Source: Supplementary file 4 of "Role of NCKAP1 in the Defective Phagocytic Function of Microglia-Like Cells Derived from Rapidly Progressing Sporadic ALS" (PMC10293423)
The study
The authors turn blood monocytes from people with sporadic amyotrophic lateral sclerosis (ALS) into microglia-like cells (iMGs) with GM-CSF and IL-34, and compare cells from patients whose disease progresses slowly or rapidly, including their handling of latex beads and their actin cytoskeleton.

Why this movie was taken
It is the live-imaging record for iMGs from a patient with rapidly progressive ALS, with no NCKAP1 overexpression or knockdown described; companion movies show slow-progression cells and cells with altered NCKAP1. Single panel. Red is F-actin (SiR-actin dye), blue is nuclei (given as DAPI), and the grey transmitted-light (DIC) image shows the latex beads (1.1 µm according to the methods), which were added before imaging. Widefield DeltaVision system, one frame every 1 min 30 s; the printed clock runs from about 5 s to 4 h (161 frames). Scale bar 25 µm. The frames carry no label for patient group; identification rests on the file number and caption.

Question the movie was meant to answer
What happens between these cells and the beads over several hours, do the cells take beads up, and what does F-actin do where they meet?

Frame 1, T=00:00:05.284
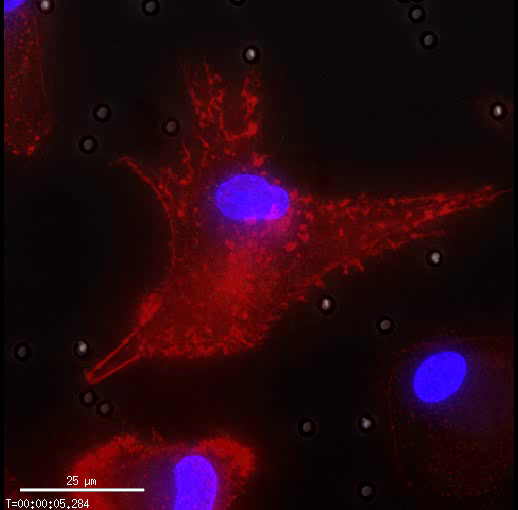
These are microglia-like cells derived from a patient's blood monocytes, and like other professional phagocytes they use actin both to explore and to eat. In phagocytes generally, a particle touching the membrane triggers local actin assembly, the membrane extends around it as a cup or ruffle, and the closed phagosome then sheds its actin and moves inward. NCKAP1 belongs to the WAVE complex, which activates Arp2/3 to build branched actin, so this unmanipulated rapid-progression culture tests how that machinery copes with inert latex beads.

At the start, the central cell is well spread and anchored by several processes. SiR-actin marks a long tapering arm, paired strands in a thinner one, a cable along a concave edge probably under tension, short spikes along the margin, and many puncta that could be adhesions, podosome-like structures or small ruffles. A neighbour has a dense, fringed actin rim, while another is barely labelled, through either less F-actin or poorer dye loading.

The beads lie almost entirely outside the cells. A few sit within microns of the central cell's processes and margin, but none has an actin cup and none is clearly internalised. The halo around each bead makes exact contact hard to judge.

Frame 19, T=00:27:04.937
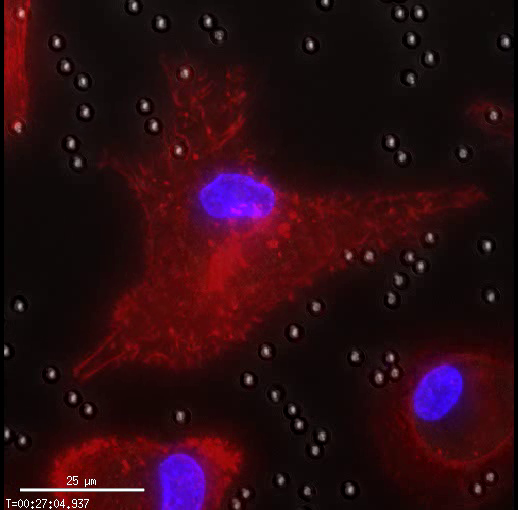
The cells are meeting far more beads, but uptake has barely begun. Beads have accumulated around them, probably by settling. Most next to the central cell keep changing neighbours, so they are likely still diffusing or rolling. One bead has stayed on its upper branched process since about 4.5 min, and a second has stayed near the process base late in the interval, which suggests adhesion. Neither has a convincing actin cup, and overlap in a widefield view cannot prove engulfment.

The central cell is also remodelling. Its lower-left margin spreads outward, filling in the base of the paired-strand process while the tip stays anchored, and the concave edge cable weakens. Puncta fade too, though a focus change may contribute.

The once dim neighbour now shows a curved actin band, and its nucleus has moved a few microns relative to the other cells. The cell at the upper left gains parallel, stress-fibre-like bundles. Actin assembly or continued SiR-actin loading could brighten both, but the new organisation and nuclear movement point to real rearrangement.

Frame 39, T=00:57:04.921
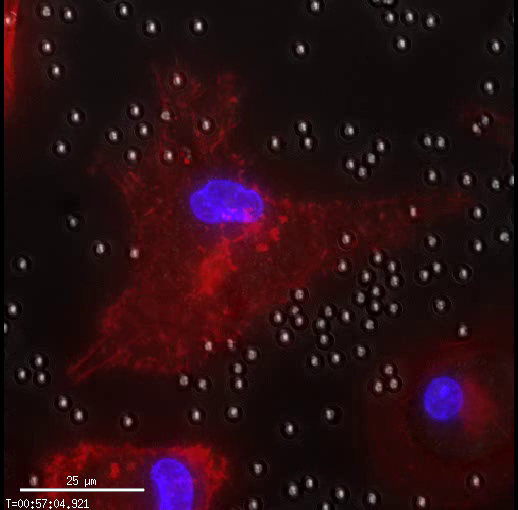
Beads now rest on the central cell, but they seem to be held passively and I still see no clear engulfment. The two on its upper process have kept their places for another 30 minutes, moving with the cell through a slight field drift, so they are probably adhering. Adhesion is not special to the cell, though: of the beads present at 27 min, about half hold their place both over cells and on bare substrate. Those just beside the cells move most, only about a third staying put. No bead carries a convincing F-actin collar, and SiR-actin beside beads is no brighter than elsewhere on the cell; a bright punctum near the process base was there before a bead appeared beside it.

F-actin instead becomes relatively more prominent in an irregular patch below the nucleus, perhaps dorsal ruffles, while the periphery dims; bleaching or a focus shift could contribute.

The lower-right neighbour changes most. Its nucleus becomes rounder and smaller in outline by about 42 min, and a diffuse actin patch grows beside it while the curved actin band is still sharp. The band then fades by about 50 min, leaving the patch. That suggests cortical disassembly with a shape change, possibly retraction or stress.

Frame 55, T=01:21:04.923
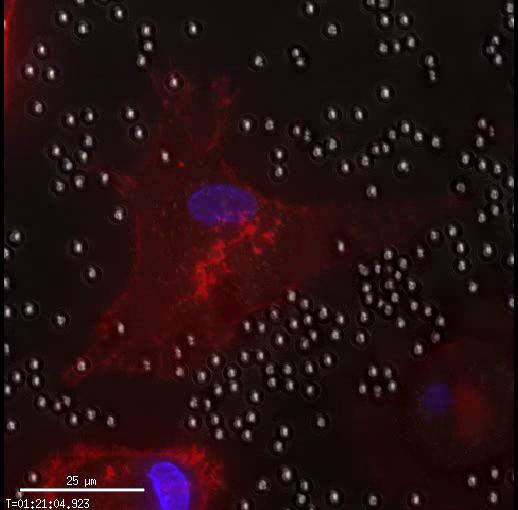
The central cell holds beads without visibly committing actin to them, while its own F-actin signal becomes concentrated near the nucleus. The two beads on its upper process are still there. A third has stayed at the base of the long arm for the whole interval and seems to lose much of its dark halo by about 69 min; engulfment or a different height could explain that, but no actin cup is seen.

SiR-actin fades from the arm, puncta and lower-left strands, yet the patch below the nucleus resolves into a chain of sharp clumps. Ruffles usually last minutes, so this persistence weakens my dorsal-ruffle reading; endosome-associated actin or dye trapped in vesicles now seems likelier.

The lower-right neighbour's nucleus shrinks further and dims, beside diffuse actin, consistent with worsening stress. The central nucleus dims too, but the lower-left cell keeps its bright nucleus and fringed rim, so uniform bleaching is insufficient; local focus differences remain possible.

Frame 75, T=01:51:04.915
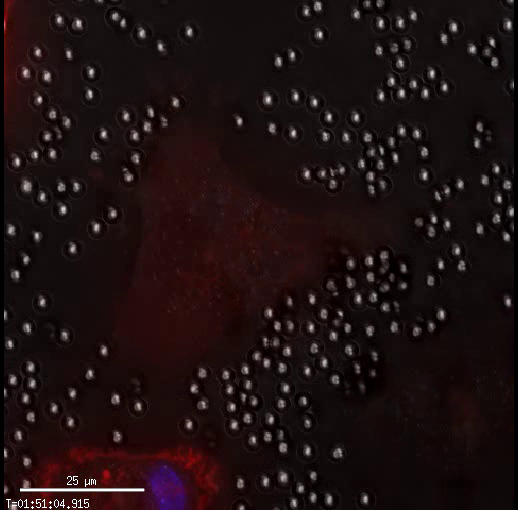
The central cell has most likely died, by a swelling, lytic route rather than orderly apoptosis. Between about 1:22 and 1:27 it loses its actin strands and edge cable, and SiR-actin becomes an even haze in a smooth, rounded outline. At 1:24 a round, strand-free bulge appears within one frame at the base of the upper process. The clumps below the nucleus fade by about 1:28. The nuclear stain is almost gone by 1:36 without obvious fragmentation, but it falls smoothly through the collapse and was already low when the collapse began, so leakage at rupture need not explain it; bleaching or an earlier failure fits as well. The lower-left neighbour keeps its sharp actin rim, which argues against a general focus or bleaching effect on actin, but light or dye toxicity could have contributed.

The few beads lying over the cell end up along its border. The one at the base of the upper process is probably pushed out about 5 µm as the bulge appears, so it was probably attached outside, not ingested. The bead at the process tip stays put. The arm-base bead also keeps its place but dims over about 10 minutes at the swollen edge, together with a bead that had only just arrived beside it. A change in focus or overlying cell material explains that shared dimming better than engulfment.

The lower-right neighbour also loses its nuclear stain by about 1:30 and then nearly all its diffuse actin signal, so its earlier "stress" was probably dying.

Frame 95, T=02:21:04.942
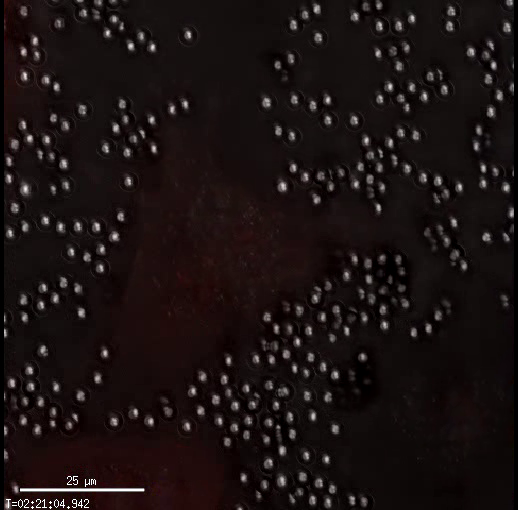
The lower-left cell now dies in much the same way as the central one. Its nuclear stain, already well down as the interval opens, keeps falling steadily while its fringed actin rim stays sharp. Between about 2:12 and 2:16 the rim and internal actin spots give way to a smooth haze, and the nucleus is almost gone by 2:21. Beads stay in focus throughout, so defocus cannot explain this. A slow nuclear fade followed by abrupt cortical collapse again suggests lytic membrane failure, although bleaching could account for part of the fade. No bead meal precedes it in the visible part of the cell, and with three cells lost in turn, shared stress such as light, dye or culture conditions looks more likely than bead overload, though the movie cannot separate them. The upper-left cell's signal also fades, but too little of it is visible to call.

The central remnant keeps dimming, probably through leakage and bleaching. Loose beads still jostle along its border but scarcely enter, so a swollen membrane may still be holding them off. Bead movement here is passive; I see no actin cup or uptake.

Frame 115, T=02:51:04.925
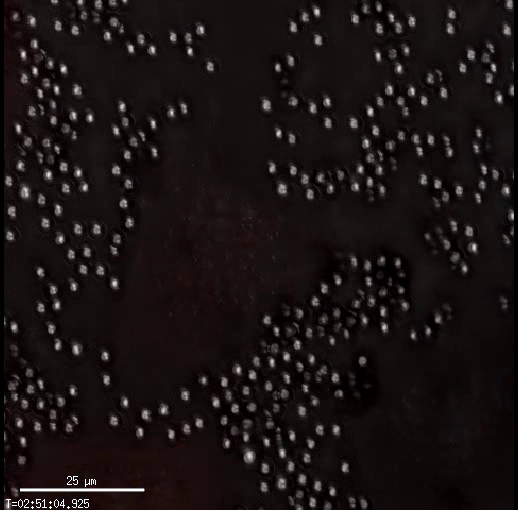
The cells now behave as inert remnants. Over 30 minutes, nothing extends, ruffles or rebuilds an actin edge, and no nuclear stain returns. SiR-actin haze fades gradually in the central and lower-left remnants, without another abrupt loss, as expected from slow leakage, actin breakdown or bleaching of what remains. Fine granules around the former central nucleus persist largely in place, probably residual organelles or debris no longer being transported.

Most beads have settled too: about three-quarters of those in the field keep their places for the whole interval, apart from field drift. The remaining loose ones reshuffle, and more collect on the upper-left side, but they still line the central and lower-left remnants instead of spreading over them. The remnants therefore still act as physical barriers, though the movie cannot show whether their membranes are swollen or leaky. A bead at the central remnant's lower-left border is one of those that hold, and no actin gathers around it, so passive sticking like that on the bare substrate explains it. The upper-left cell's signal is now almost gone, which makes its loss more likely, but it remains mostly out of view.

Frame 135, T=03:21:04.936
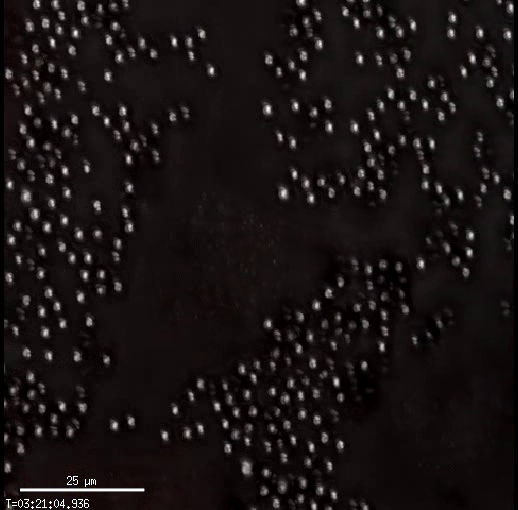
The dead cells persist as stationary ghosts, and nothing suggests recovery or uptake. SiR-actin haze fades gradually to near background in the central remnant and thins in the lower-left one, with no second abrupt loss. Slow leakage, filament breakdown and bleaching remain possible and can't be separated here.

The bodies outlast their signal. Beads still stop along the central border even where the haze has vanished, and the lower-right remnant, dim for well over an hour, also stays nearly free of them. Residual membrane and cell contents probably still occupy that space. The granules around the former central nucleus keep their arrangement too, so the remnant has not visibly detached or dispersed.

More loose beads gather on the central remnant's left, while a few briefly enter the gap above it without being retained. The bead at its lower-left border holds for another 30 minutes, moving only with field drift. With no actin response, this still fits passive sticking.

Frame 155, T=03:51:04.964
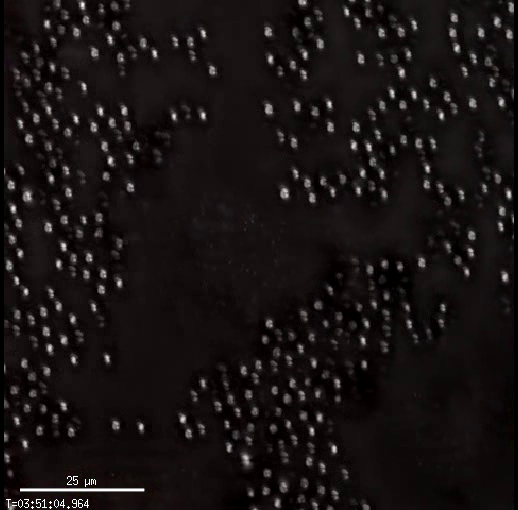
The cells remain dead, and their remnants are now little more than passive obstacles. No actin edge or nuclear stain returns, and the SiR-actin haze in the lower-left remnant sinks close to background. Fewer granules are visible around the former central nucleus. Slow breakdown or loss could explain that, though a small focus change could too; those still seen have not clearly moved.

Beads still skirt the central remnant, but their mobility differs around it. On its left, some that lined the border have drifted away while others replace them, so contact there is mostly reversible. One bead on the upper-left border and the long-held one at the lower left stay put throughout, as do many along the upper-right border. These have probably stuck to the coverslip, residual membrane or cell debris. None shows associated actin, so retention is not evidence of uptake. With the cells lost by about 2 h 20 min, the later footage cannot measure their phagocytic ability.

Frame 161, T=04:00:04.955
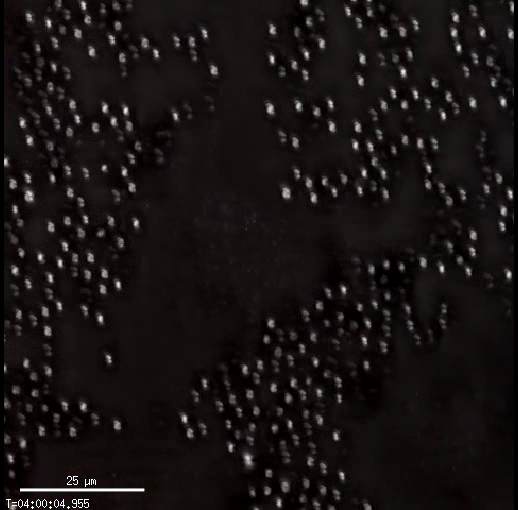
Nothing in the cells revives during the last nine minutes: no actin edge, ruffle or nuclear stain returns, and the faint granules around the former central nucleus remain roughly in place.

Only a minority of beads move, and they do so passively; about four in five keep their places. On the central remnant's left, single beads shift by a few microns between frames, some reaching slightly past the usual border without going further, so residual material probably still blocks them. A bead at the gap above wanders and blurs, as expected if it changes height. The long-held lower-left bead, most of the upper-right border and a curved chain beside the lower-right remnant stay put, consistent with sticking.

Across the four hours, living cells touched and held beads, but I saw no convincing actin cup or internalisation before they died. Small or brief cups could have been missed at this resolution and interval. The companion slow-progression cell gathers dozens of beads and keeps its nuclear stain for four hours, so the contrast fits poorer bead handling here. One field per condition cannot tie that, or the deaths, to rapid-progression ALS, and cells with altered NCKAP1 from either patient group also lose their actin within about two and a half hours.

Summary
Phagocytes normally engulf particles by building a branched-actin cup, partly through WAVE–Arp2/3, then closing the membrane around the particle. Here the spread, patient-derived central cell begins with SiR-actin-rich processes, an edge cable and puncta (0:00), and its lower-left margin spreads by 27 min. Beads settle around it; two stay on its upper process through 1:21, probably adhering, but about half of all beads hold their place just as well on bare substrate. Peripheral F-actin signal dims, and a patch below the nucleus resolves into persistent clumps (0:57–1:21).

The cells then fail in turn. The lower-right nucleus becomes smaller and rounder by 42 min, and its stain is lost by about 1:30. The central cell abruptly loses its actin architecture between about 1:22 and 1:27, with a sudden bulge at 1:24, and becomes a smooth-edged haze; its nuclear stain, already fading, is almost gone by 1:36. The lower-left rim collapses at 2:12–2:16 after a similar slow nuclear fade. These changes probably represent lytic death. Thereafter nothing rebuilds; the remnants fade while most beads stay stuck and the loose ones stop at their borders through 4:00.

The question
The movie answers the question partly. Beads contact living cells and some are retained, but I saw no convincing uptake, and F-actin beside beads is no brighter than elsewhere on the cell. One arm-base bead lost its halo around 1:09, then dimmed in place at the swollen edge from 1:25 together with a newly arrived neighbour, which suggests optics rather than engulfment. A bead at the base of the upper process was probably pushed aside by the bulge, so it had been outside. By 2:21 later bead positions reflect passive behaviour, not phagocytosis. Widefield overlap cannot separate attached from internalised beads, and brief cups could fall between 90-second frames.

The companion slow-progression cell gathers dozens of beads into actin-rich clusters, and its actin dims sharply only after about 3:40. An NCKAP1-overexpressing rapid-progression cell also gathers many, but most shift with its swelling edge when it collapses at about 2:22–2:33, so gathering need not mean internalisation. In a larger study, uptake of E. coli particles by ALS monocyte-derived microglia-like cells fell by 60% in slow and 79% in rapid progressors relative to healthy donors (PMC8887023). This movie agrees in direction but, with few cells, cannot show a disease effect.

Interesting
1. Cells lose actin abruptly but nuclear stain slowly, without obvious fragmentation, although one nucleus shrinks first. Lytic death is likely (moderate-to-high confidence); its cause is unknown. A slow-progression cell with NCKAP1 knockdown and few beads collapses by about 2:00, so neither rapid progression nor bead load is needed. Pyroptotic mouse macrophages leave corpses crowned with actin-rich projections (PMC11695261); none are seen here, which weakly argues against that route. Compare bead-free, dye-free and low-light cultures, with propidium iodide, annexin V and LDH release, plus caspase, gasdermin or MLKL inhibition.

2. SiR-actin-positive clumps below the central nucleus persist before death. They could be endosomal actin, aggregates or trapped dye, an early sign of failure or coincidence (low confidence). Compare Lifeact with SiR-actin, fix for phalloidin and endolysosomal markers, and test whether clumps predict death across many cells.

3. The central cell's body stays almost bead-free both before death (about two beads, against roughly nineteen expected for its area at 1:22) and for over two hours after, even when the haze fades. Height, surface charge or matrix may exclude beads from the living cell, and swelling then residual membrane from the dead one (moderate confidence in a barrier, low in its composition). Use membrane dye, z-stacks and hyaluronidase, with an outside-only bead label to score attachment.

